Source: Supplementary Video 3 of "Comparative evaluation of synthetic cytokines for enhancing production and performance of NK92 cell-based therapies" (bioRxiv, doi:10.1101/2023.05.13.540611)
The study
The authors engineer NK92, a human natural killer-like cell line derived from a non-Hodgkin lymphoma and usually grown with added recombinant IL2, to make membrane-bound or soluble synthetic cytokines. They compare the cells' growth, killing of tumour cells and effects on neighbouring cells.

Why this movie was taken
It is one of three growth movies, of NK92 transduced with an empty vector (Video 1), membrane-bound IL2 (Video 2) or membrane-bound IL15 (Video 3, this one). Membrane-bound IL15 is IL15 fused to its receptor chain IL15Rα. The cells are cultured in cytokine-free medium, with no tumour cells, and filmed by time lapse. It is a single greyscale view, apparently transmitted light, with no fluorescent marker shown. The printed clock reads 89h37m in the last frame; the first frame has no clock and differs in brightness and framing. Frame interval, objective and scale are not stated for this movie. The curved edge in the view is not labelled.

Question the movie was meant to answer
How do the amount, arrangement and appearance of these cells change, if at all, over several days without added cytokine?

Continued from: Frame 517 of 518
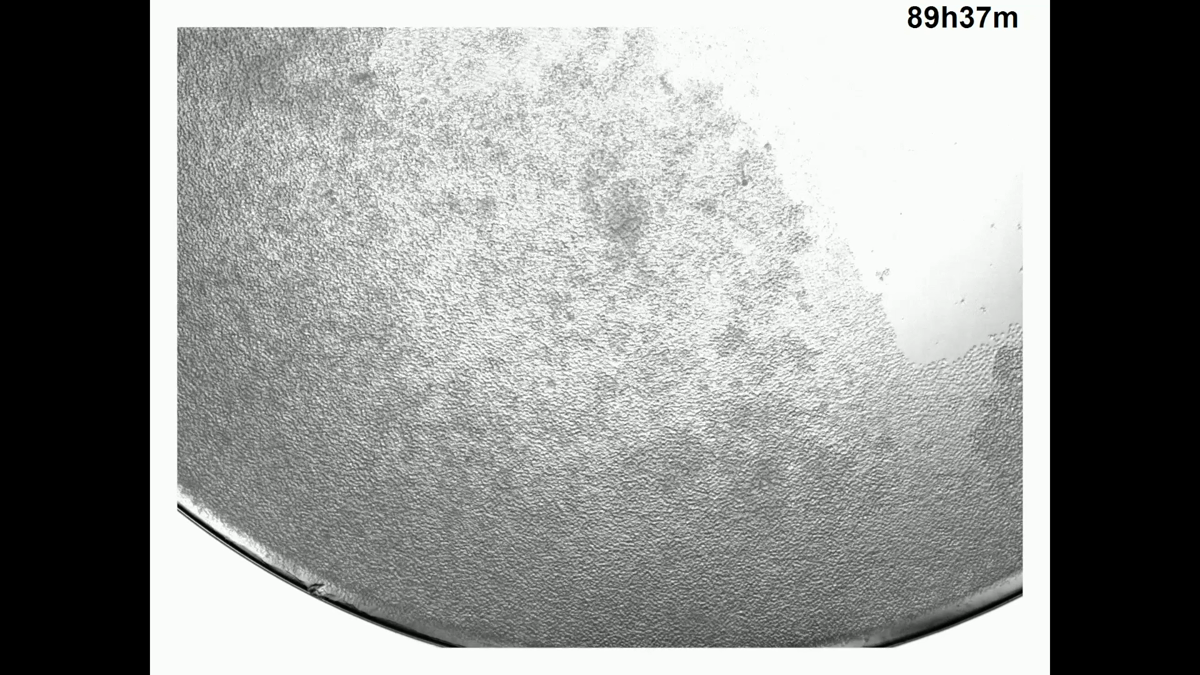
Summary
NK92 cells are suspension lymphocytes that adhere to one another, probably through LFA-1 and ICAM-1. They normally need IL2 (PMC5341330); here IL15 tethered to IL15Rα should supply the same IL2Rβ/γc–JAK–STAT5 survival and division signal from the cell's own surface or a neighbour's, though the movie does not show signalling.

The cells began as scattered singles and small clumps. They gathered into compact clusters, probably within about six hours judging by the clocks on the matching movies, and by 19h15m these had merged into fewer, larger bodies. Covered area rose clearly by 37h15m. From about 40h to 57h, clusters bridged and fused into one large aggregate and a rod. Both kept reshaping until about 74h: holes, notches and lobes opened and closed, and a knob budded off the rod, probably through competing cell crawling. Meanwhile loose cells filled the floor, most visibly by 70h07m, and formed new small clusters. From about 76h the clusters frayed and their cells probably crawled outward, until by 89h37m a nearly continuous sheet covered most of the visible floor.

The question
The movie answers the descriptive question clearly, but growth and cause only partly. Without added cytokine, the cells changed from a sparse, dispersed population (frame 1) to large fused clusters (frames 257 and 323), then clusters within a carpet of loose cells (frame 401), then a broad sheet (frame 517). Sheet plus clusters at 70h, and near-complete cover at 89h37m without widespread fragmentation, make net expansion likely and sustained survival well supported. Stacking, unstacking, migration and movement across the view's edge prevent a cell count or doubling time, and individual divisions were not resolved.

The matching movies help with cause. Empty-vector cells also gathered into clusters at first and also formed a loose sheet, so neither is specific to IL15. However, their clusters shrank to small clumps, and their cover peaked at about 51–54h and then roughly halved by 85–90h, whereas cover here kept rising to about 80h and then held. Membrane-IL2 cells likewise gained cover late. This supports growth driven by the tethered cytokine. It is one view of each culture, at different positions in the well and with glare hiding some cells, so replicate counts are still needed.

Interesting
1. Clusters dissolved into the sheet after about 76h. Crowding may equalise contacts, or depleted medium may weaken adhesion. Membrane-IL2 clusters had also frayed by about 74h but, on a less crowded floor, still kept dense bodies at 89h, which fits crowding without proving it. I am confident of the dispersal, not its cause. Replacing medium at 75h, varying seeding density, and measuring LFA-1/ICAM-1 would separate these.

2. Aggregates behaved like active, fluid-like tissue: necks filled within hours, yet whole bodies elongated, tore and resealed instead of steadily rounding. Cell crawling probably competes with cohesion. I am fairly confident of the behaviour, less of the mechanism. Tracking sparsely labelled cells with and without ROCK, Arp2/3 or LFA-1 inhibition would test it.

3. After about 74h the sheet's long edge beside the aggregate withdrew, even as the aggregate unstacked behind it, while a front near the wall moved into bare floor. The empty-vector sheet also has a sharp edge that draws back, so this behaviour is not unique to IL15 cells or to this well. Collective inward crawling, local density, floor shape, chemical cues or slow convection could explain it. I am confident of the asymmetry here, not of its cause. Replicate wells, rotated plates, tracer beads and tracking of edge cells would test it.

